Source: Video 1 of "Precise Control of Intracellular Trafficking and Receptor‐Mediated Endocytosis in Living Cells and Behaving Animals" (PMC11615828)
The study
The authors build RIVET, a system that uses inducible dimerization to tether chosen vesicles to cytoskeletal tracks. In its chemical form, one partner (FKBP) is fused to a vesicle marker, the other (FRB) to a microtubule-binding protein, and rapamycin brings them together.

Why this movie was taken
It is a control for the tool's components; no rapamycin treatment is mentioned. COS7 cells express EMTB-CFP-FRB, which labels microtubules (left, shown blue), and a TGN38 marker of post-Golgi vesicles fused to mNeon (middle, green). Upper row: TGN38-mNeon, without FKBP. Lower row: TGN38-mNeon-FKBP. Right: vesicle trajectories from tracking software, blank at the start; the tracks are coloured, probably by mean speed as in the paper's figures, but no colour key is shown. One cell per row. Images every 2.5 s; the printed clock runs from 0.0 to 87.5 s. Scale bars 10 µm, one per row; they differ in drawn length, so the two rows are not at the same magnification.

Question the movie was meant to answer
How do TGN38-labelled vesicles move in cells with the FKBP-tagged marker compared with cells with the untagged marker?

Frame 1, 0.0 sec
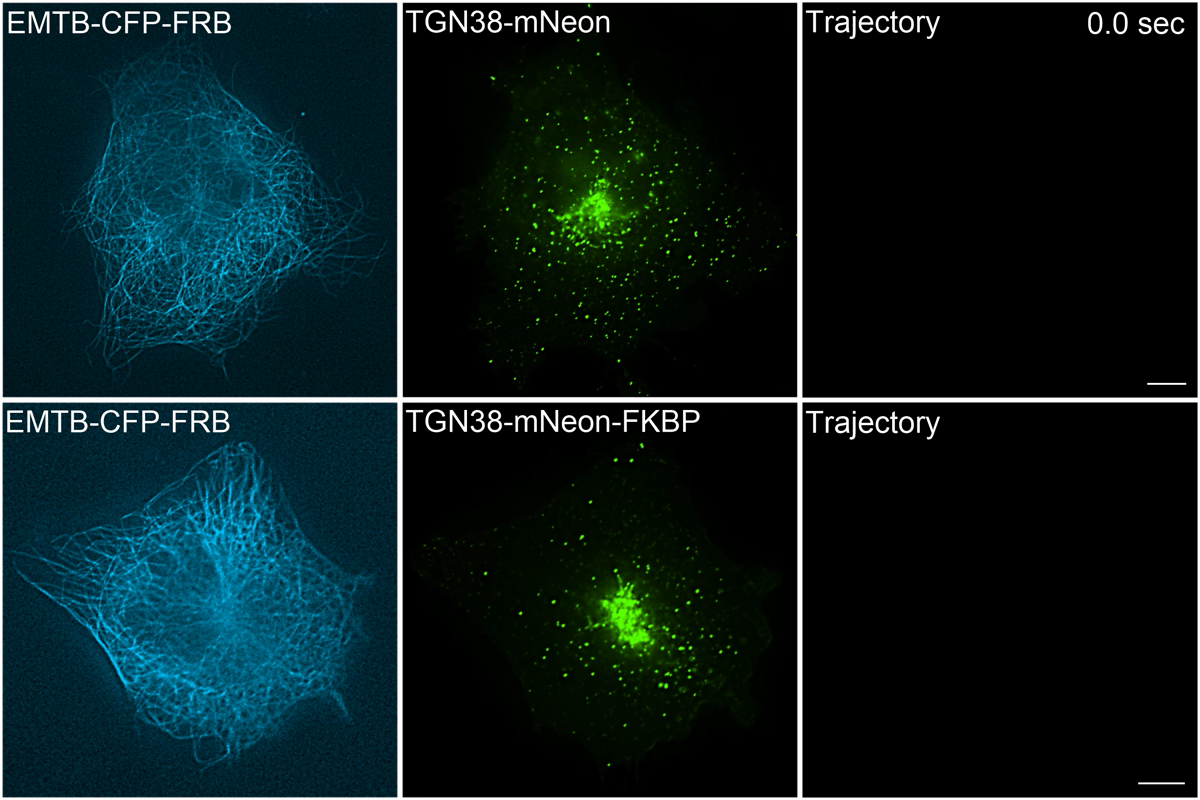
Each COS7 cell is sorting membrane cargo at its trans-Golgi network (TGN) and exchanging it with the periphery in small carriers. TGN38 is known to keep its Golgi location by retrieval from the plasma membrane and endosomes [PMC3704519], so its puncta probably include both outgoing carriers and returning endosomes. In such cells kinesins generally haul carriers toward microtubule plus ends at the periphery, while dynein brings them back and holds the Golgi near the centrosome. EMTB, the microtubule-binding part of ensconsin, places FRB along these tracks. FKBP on a vesicle should grip FRB only when rapamycin bridges them, so the movie asks whether the tag alone, beside FRB-coated microtubules, alters vesicle movement.

Both cells start with intact microtubule arrays and a compact TGN near the point where microtubules converge; the convergence is plainer in the FKBP cell because the untagged cell's peripheral microtubules are more tangled. Discrete puncta reach the margins of both cells and do not visibly coat the microtubules. The FKBP cell has only about half as many bright puncta outside its TGN, plus many dim ones, which may be ordinary cell-to-cell variation. Movement cannot be judged yet, since no trajectories have accumulated, and movement is the better test: in the authors' rapamycin movies, tethered TGN38 vesicles mainly stop rather than line up.

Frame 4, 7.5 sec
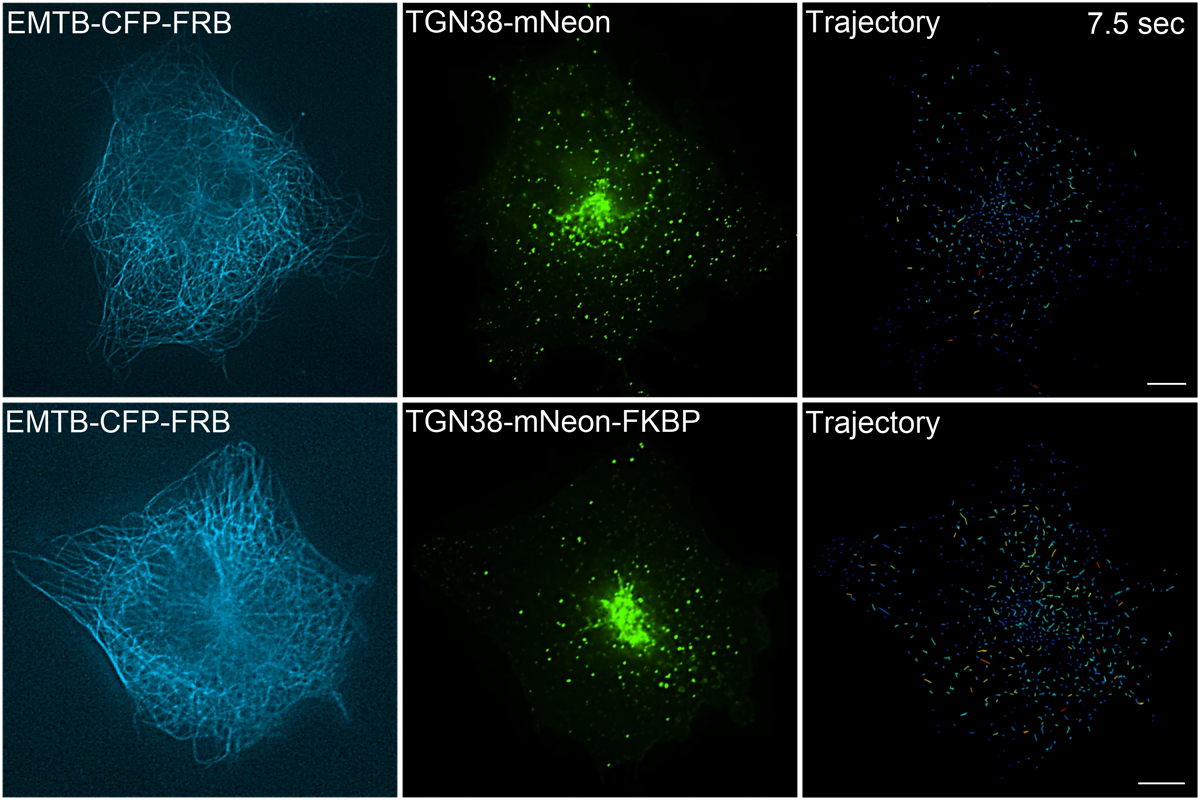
TGN38 carriers are moving in both cells, and FKBP beside FRB-coated microtubules has not frozen them. Most tracks are still short after 7.5 s, suggesting that many vesicles are pausing, jiggling in crowded cytoplasm or held by local tethers. A minority have moved further, up to roughly 2-3 µm in the FKBP cell, probably in brief kinesin- or dynein-driven runs. Tracks over the TGN and in the outermost margins are mostly short in both cells; at the TGN, dense packing also makes individual carriers hard to follow.

The FKBP cell shows more long, probably faster tracks between TGN and edge, many of them belonging to dim puncta. Its roughly 1.2-fold higher magnification exaggerates their length, and one cell per condition cannot show that the tag speeds transport. The microtubule arrays barely change in these few seconds, so the tracks reflect vesicle movement rather than network drift.

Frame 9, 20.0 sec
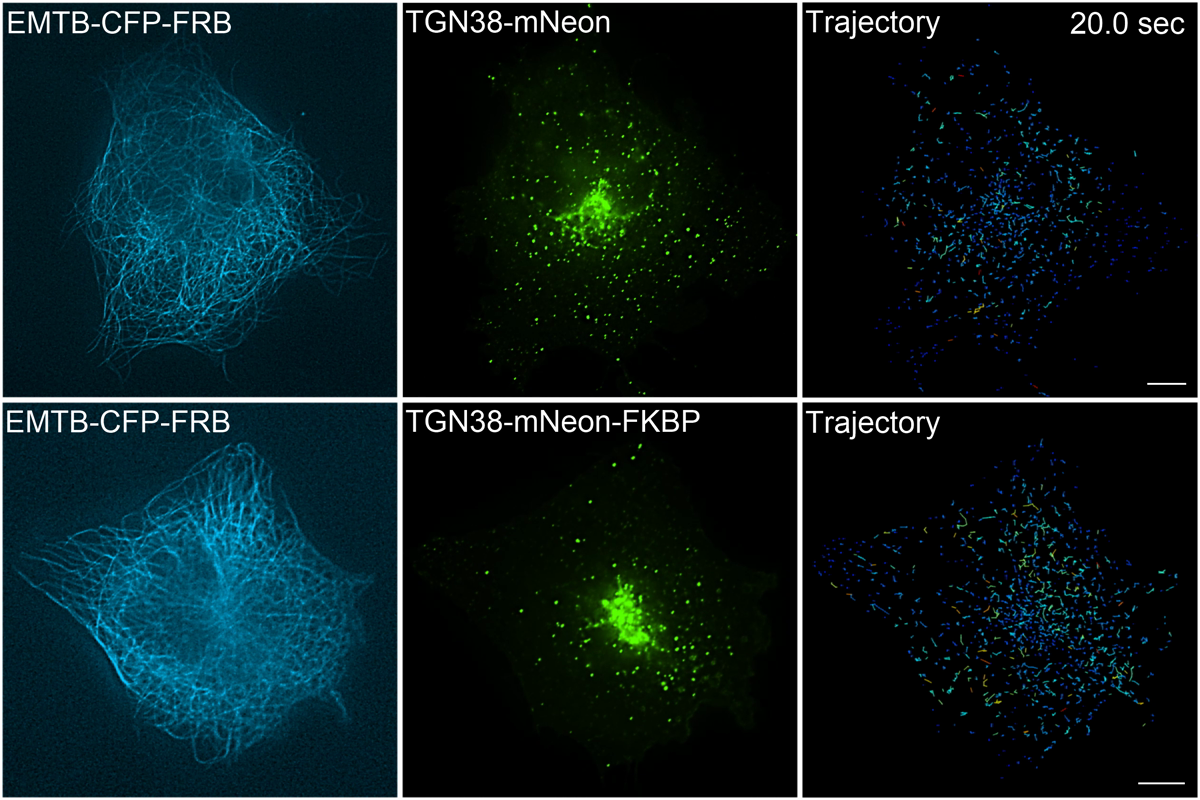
TGN38 carriers in both cells keep moving in short bursts rather than in sustained trips across the cell. Tracks have multiplied, but most are still only a micron or two long after 20 s, and several of the longest early ones, such as a curved path between the TGN and the edge of the FKBP cell, have barely grown. Those carriers probably paused, detached from their motors or left focus. Sampling every 2.5 s may also split the fastest runs into separate tracks. Finished tracks dim only slowly, so the added density does not mean that more vesicles have formed.

Movement depends on location: in the untagged cell's side lobe vesicles hardly move although microtubules reach it, so a track alone does not ensure transport. Local anchoring or few engaged motors could explain this. The FKBP cell still has the larger share of faster-coded tracks and its TGN stays compact, so there is no sign of rapamycin-independent tethering.

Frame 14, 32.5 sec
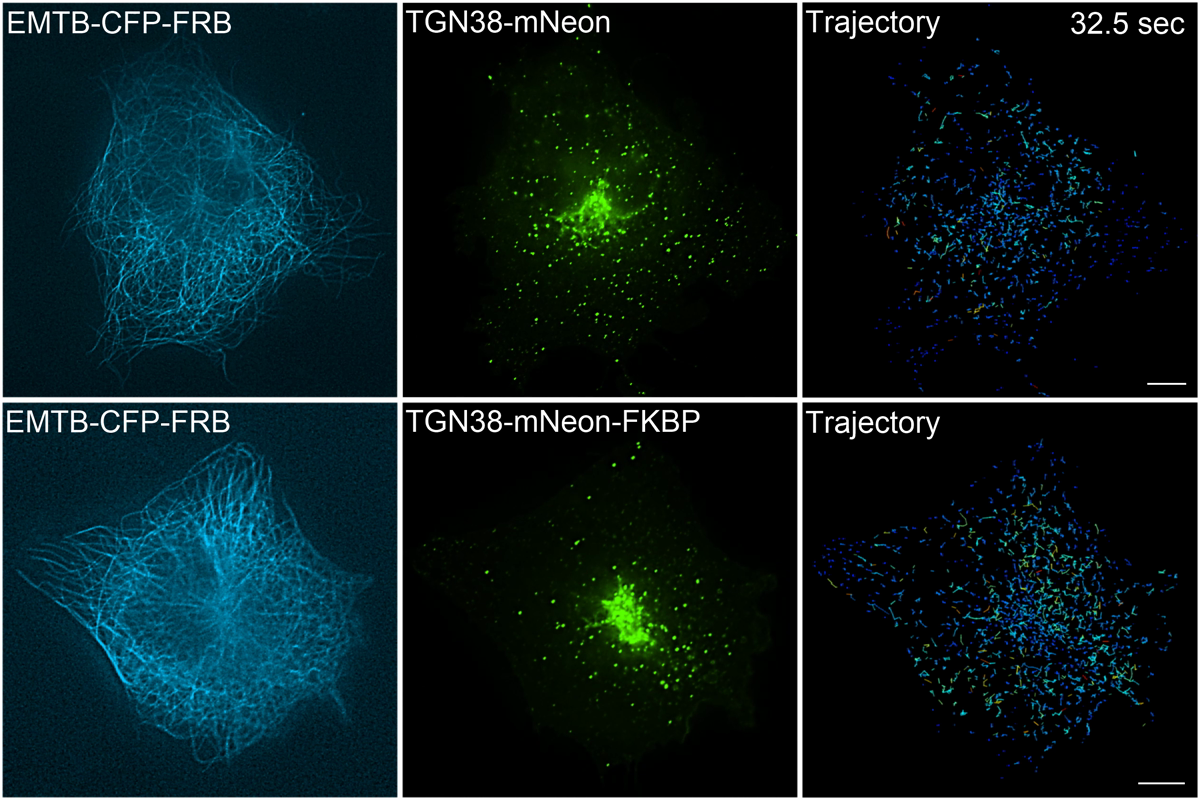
TGN38 carriers in both cells continue to switch between brief movement and long pauses, and over these 12.5 s no carrier is seen crossing from TGN to edge. A motor running steadily at about 1 µm/s, typical of kinesin or dynein in other cells, would have covered roughly 12 µm, yet most tracks remain a micron or two long. Some bright puncta near the tips of both cells have hardly moved; those at the FKBP cell's upper tip are within about 1 µm of where they began. Because the untagged cell has them too, FKBP is not needed to hold them; they may be endosomes, or carriers docked near the cortex.

As tracks accumulate in the FKBP cell, they leave a sparser patch beside the TGN, within a ring of microtubules. This is probably the nucleus, which excludes vesicles, rather than a region where transport is blocked.

The FKBP cell's microtubules are not static everywhere: in its pointed side protrusion the foremost ends have drawn back about 1-2 µm from the tip, while TGN38 puncta remain there.

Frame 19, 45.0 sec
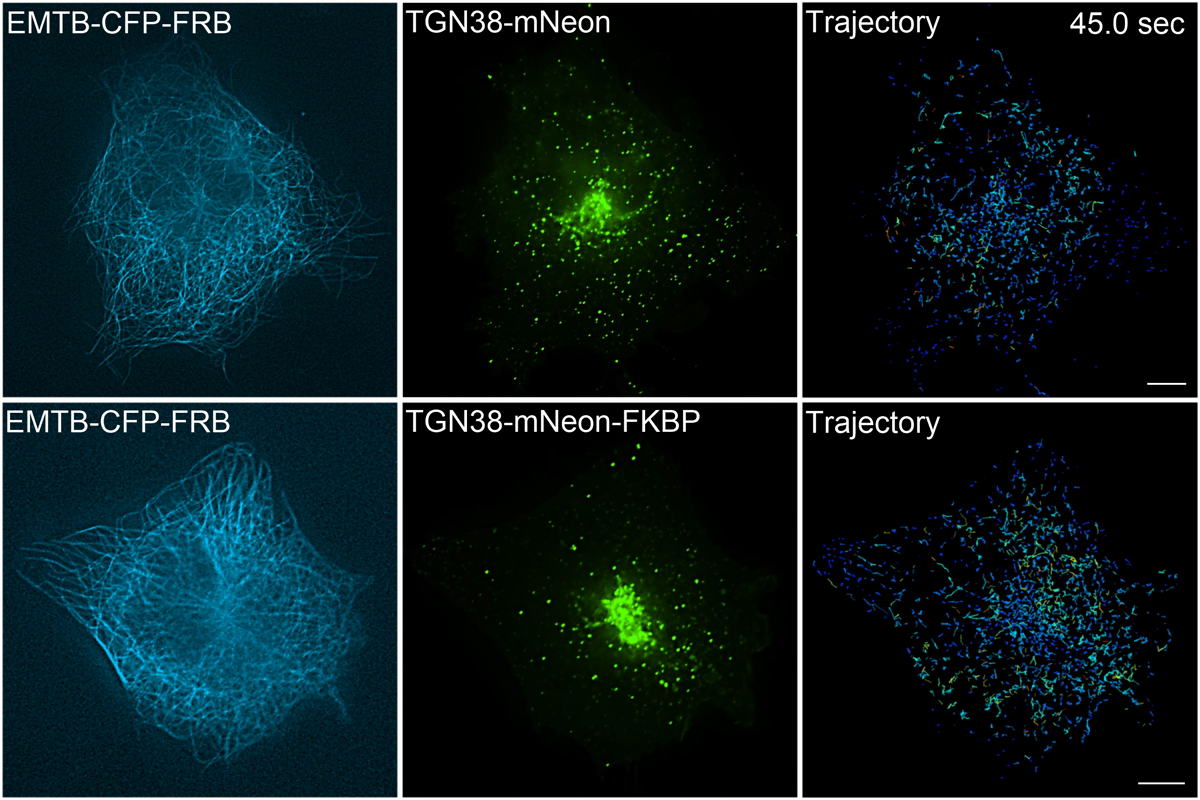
TGN38 carriers in both cells keep up the same stop-and-go traffic, and no carrier is tracked from TGN to edge. In the untagged cell, one bright vesicle near the upper margin has begun a longer trip, gliding about 2.5 µm along the margin away from the upper tip, in steps reaching roughly 0.5 µm/s, so a motor is probably pulling it. Several bright puncta near the FKBP cell's upper tip have hardly moved.

The FKBP cell's pointed side protrusion links movement to microtubule layout. Its microtubules run nearly parallel, and several longer tracks there follow the same axis, as expected if motors pull the carriers along them. Most microtubules now end 2-4 µm short of the tip they nearly reached at the start, and the puncta left beyond those ends make only short tracks, perhaps because they lack a track or are held at the cortex. Elsewhere microtubules cross, and tracks point in many directions, so carriers may stall or switch tracks at intersections.

If FKBP bound FRB strongly without rapamycin, carriers should slow or stop, yet new longer tracks still appear. Weak or brief binding cannot be excluded.

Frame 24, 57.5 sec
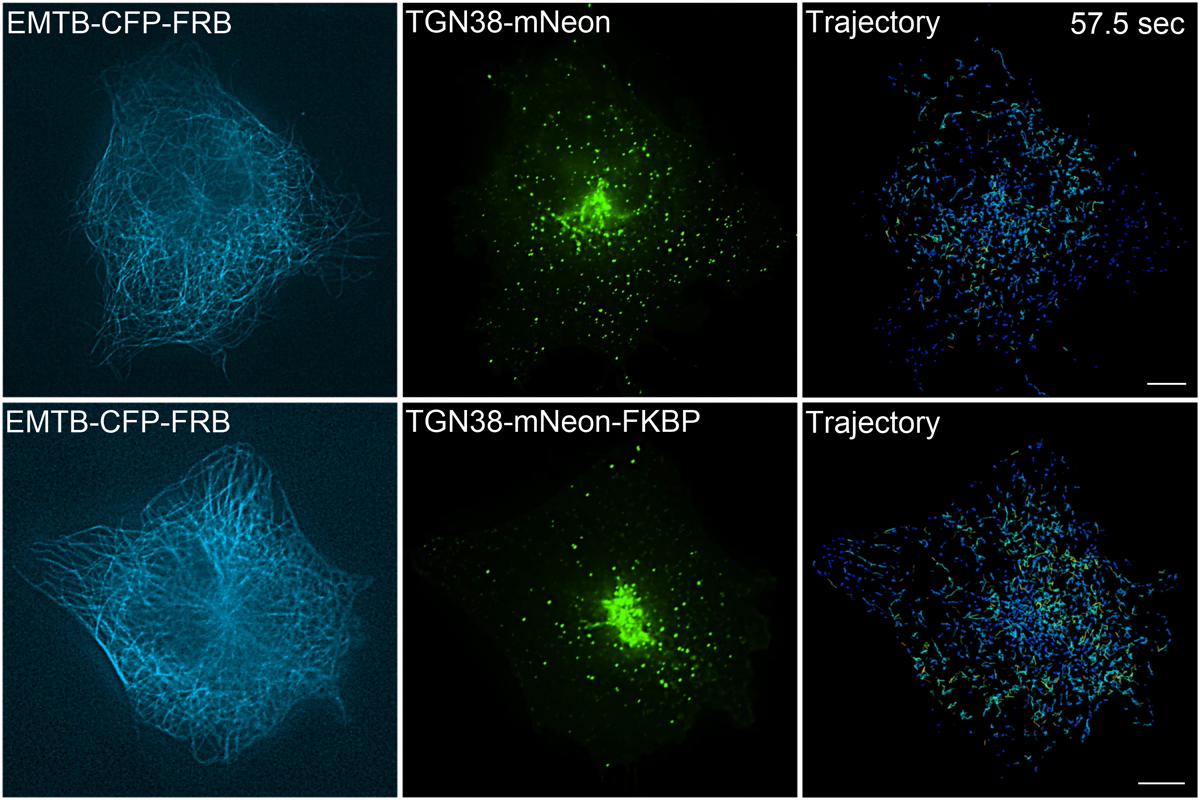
TGN38 carriers in both cells continue their stop-and-go traffic. The bright vesicle near the untagged cell's upper margin glides another 1.5 µm inward and then halts at about 52.5 s, roughly 4.3 µm from where it set off at 30 s. Its average of about 0.2 µm/s is slow for a motor running steadily, so it probably alternated pulls and pauses. Track pieces have also lengthened in the thin extension at the lower margin. Both lie far from the TGN, so they are probably peripheral carriers or endosomes being moved locally rather than cargo followed all the way from the Golgi. They also show that longer runs are not confined to the FKBP cell.

Most tracks in both cells remain short, and several bright puncta near the FKBP cell's upper tip stay within about 1.6 µm of their starting points. The bulk of the TGN stays in place, so the Golgi is not being pulled onto the microtubules. With carriers still moving, FKBP behaves as an inert passenger on these vesicles, although small changes in speed would need measurements from many cells.

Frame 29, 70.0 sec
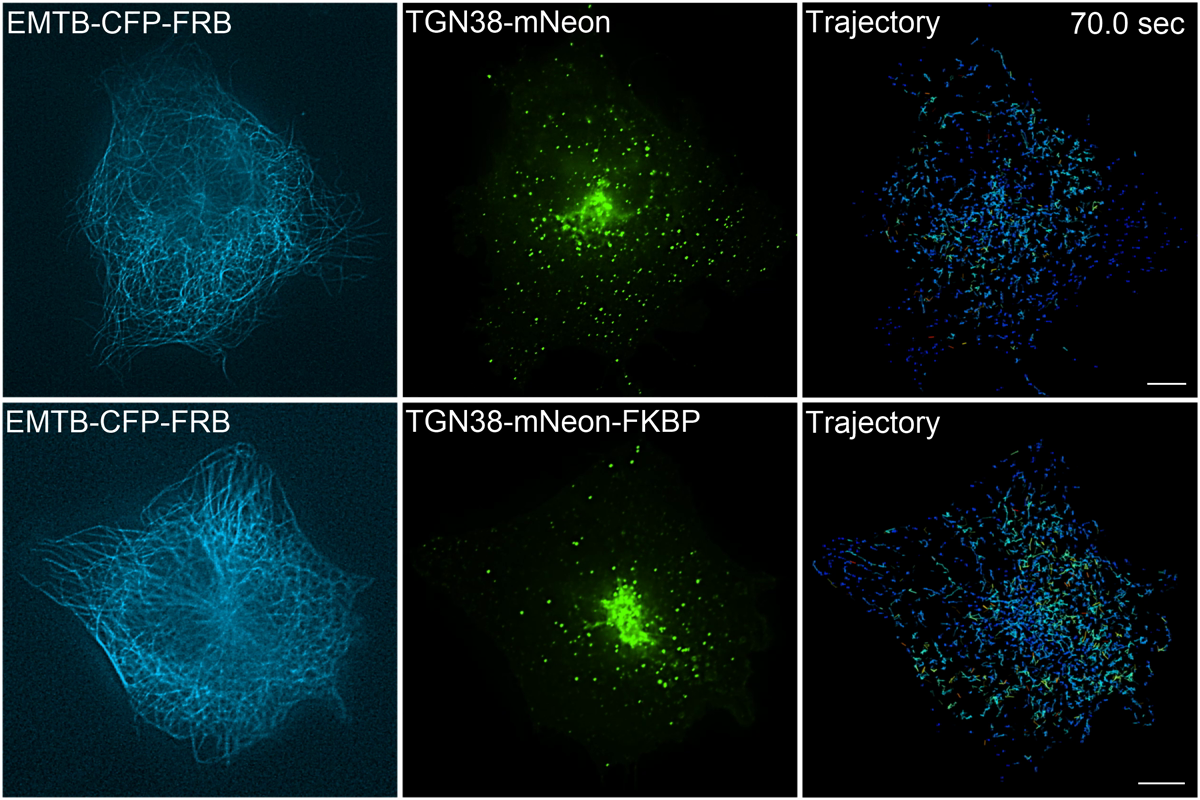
A TGN38 vesicle in the untagged cell reverses direction. The bright vesicle that had glided inward along the upper margin retraces its path for about 2.7 µm, including a step of about 1.5 µm in 2.5 s (0.6 µm/s). Its drawn track barely extends because the return overlies the outbound path. Such back-and-forth travel fits opposing motors, probably kinesin and dynein, taking turns on one vesicle, although a single motor type switching to an oppositely oriented microtubule would look the same.

Otherwise traffic stays close to steady state in both cells: short new tracks replace fading ones, and the bright TGN clusters, with their short finger-like extensions, neither shrink visibly nor disperse. Steady brightness over 12.5 s cannot measure flow into or out of the TGN. A few short, probably fast tracks appear near the untagged cell's lower margin; they could be brief motor-driven dashes, but at this frame rate the software may have joined two different vesicles.

In the FKBP cell, bright puncta near the upper tip remain in place while carriers elsewhere keep moving, so the tag still shows no obvious tethering.

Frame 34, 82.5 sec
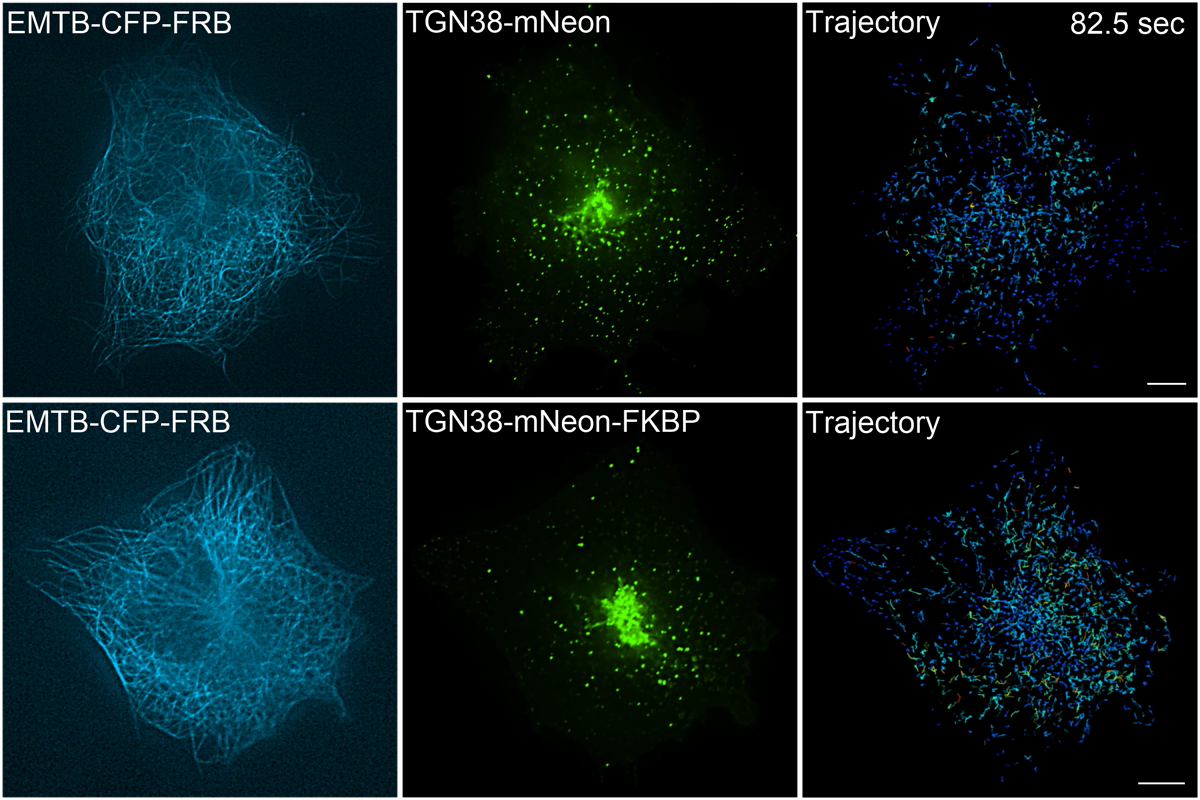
TGN38 carriers in both cells still make directed local runs. In the untagged cell, the vesicle that reversed near the upper margin continues back past its starting point toward the upper tip, then stops at about 80 s after a return of nearly 6 µm in all. In the FKBP cell, a bent track about 2 µm long, in a colour code that probably marks high mean speed, comes into view near the lower margin, and another lengthens roughly parallel to the opposite side margin. Motors may be carrying these vesicles along microtubules that bend beneath the cortex, although linking errors cannot be excluded for the fast track. Movement along the edge also shows that peripheral traffic need not point toward or away from the TGN.

Both TGN clusters remain in place, and short tracks still dominate. The microtubule arrays keep their overall form except in the FKBP cell's side protrusion, where the foremost ends now lie about 4 µm behind the tip while its puncta stay. The new runs argue against a general rapamycin-independent brake. They do not show that FKBP speeds transport, since occasional fast-coded tracks appear in both cells.

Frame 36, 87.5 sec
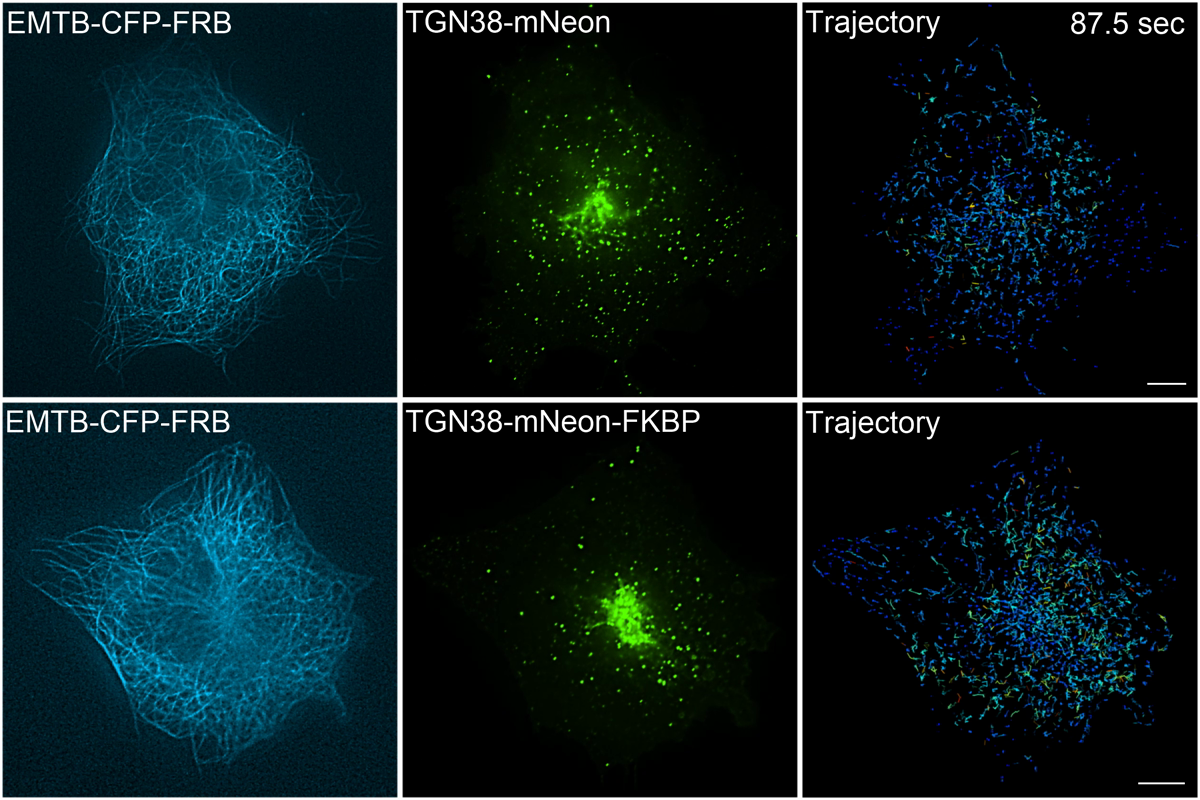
TGN38 traffic stays near steady state through the last 5 s, adding only a few short tracks, including one or two probably faster ones near the untagged cell's lower margin. Both TGN clusters hold their form, and so do the microtubule arrays apart from the FKBP cell's side protrusion, whose tip puncta now sit ahead of the withdrawn microtubule ends.

The tracks still on display, mostly from about the last minute, show that location affects movement within each cell. In the FKBP cell, most faster-coded tracks lie between the TGN and the edge, while those over the TGN and at the protrusion's tip are mainly slow-coded, as are those in the untagged cell's side lobe. Carriers probably meet motors and open tracks more readily in the mid-cytoplasm, although crowding at the TGN also limits tracking.

FKBP-tagged vesicles have not stopped: their typical step between images is about 0.14 µm from start to finish, against about 0.10 µm in the untagged cell, so the tag shows no obvious tethering by itself. The FKBP cell's somewhat faster movement could be cell-to-cell variation; excluding a modest effect would require speeds from many cells.

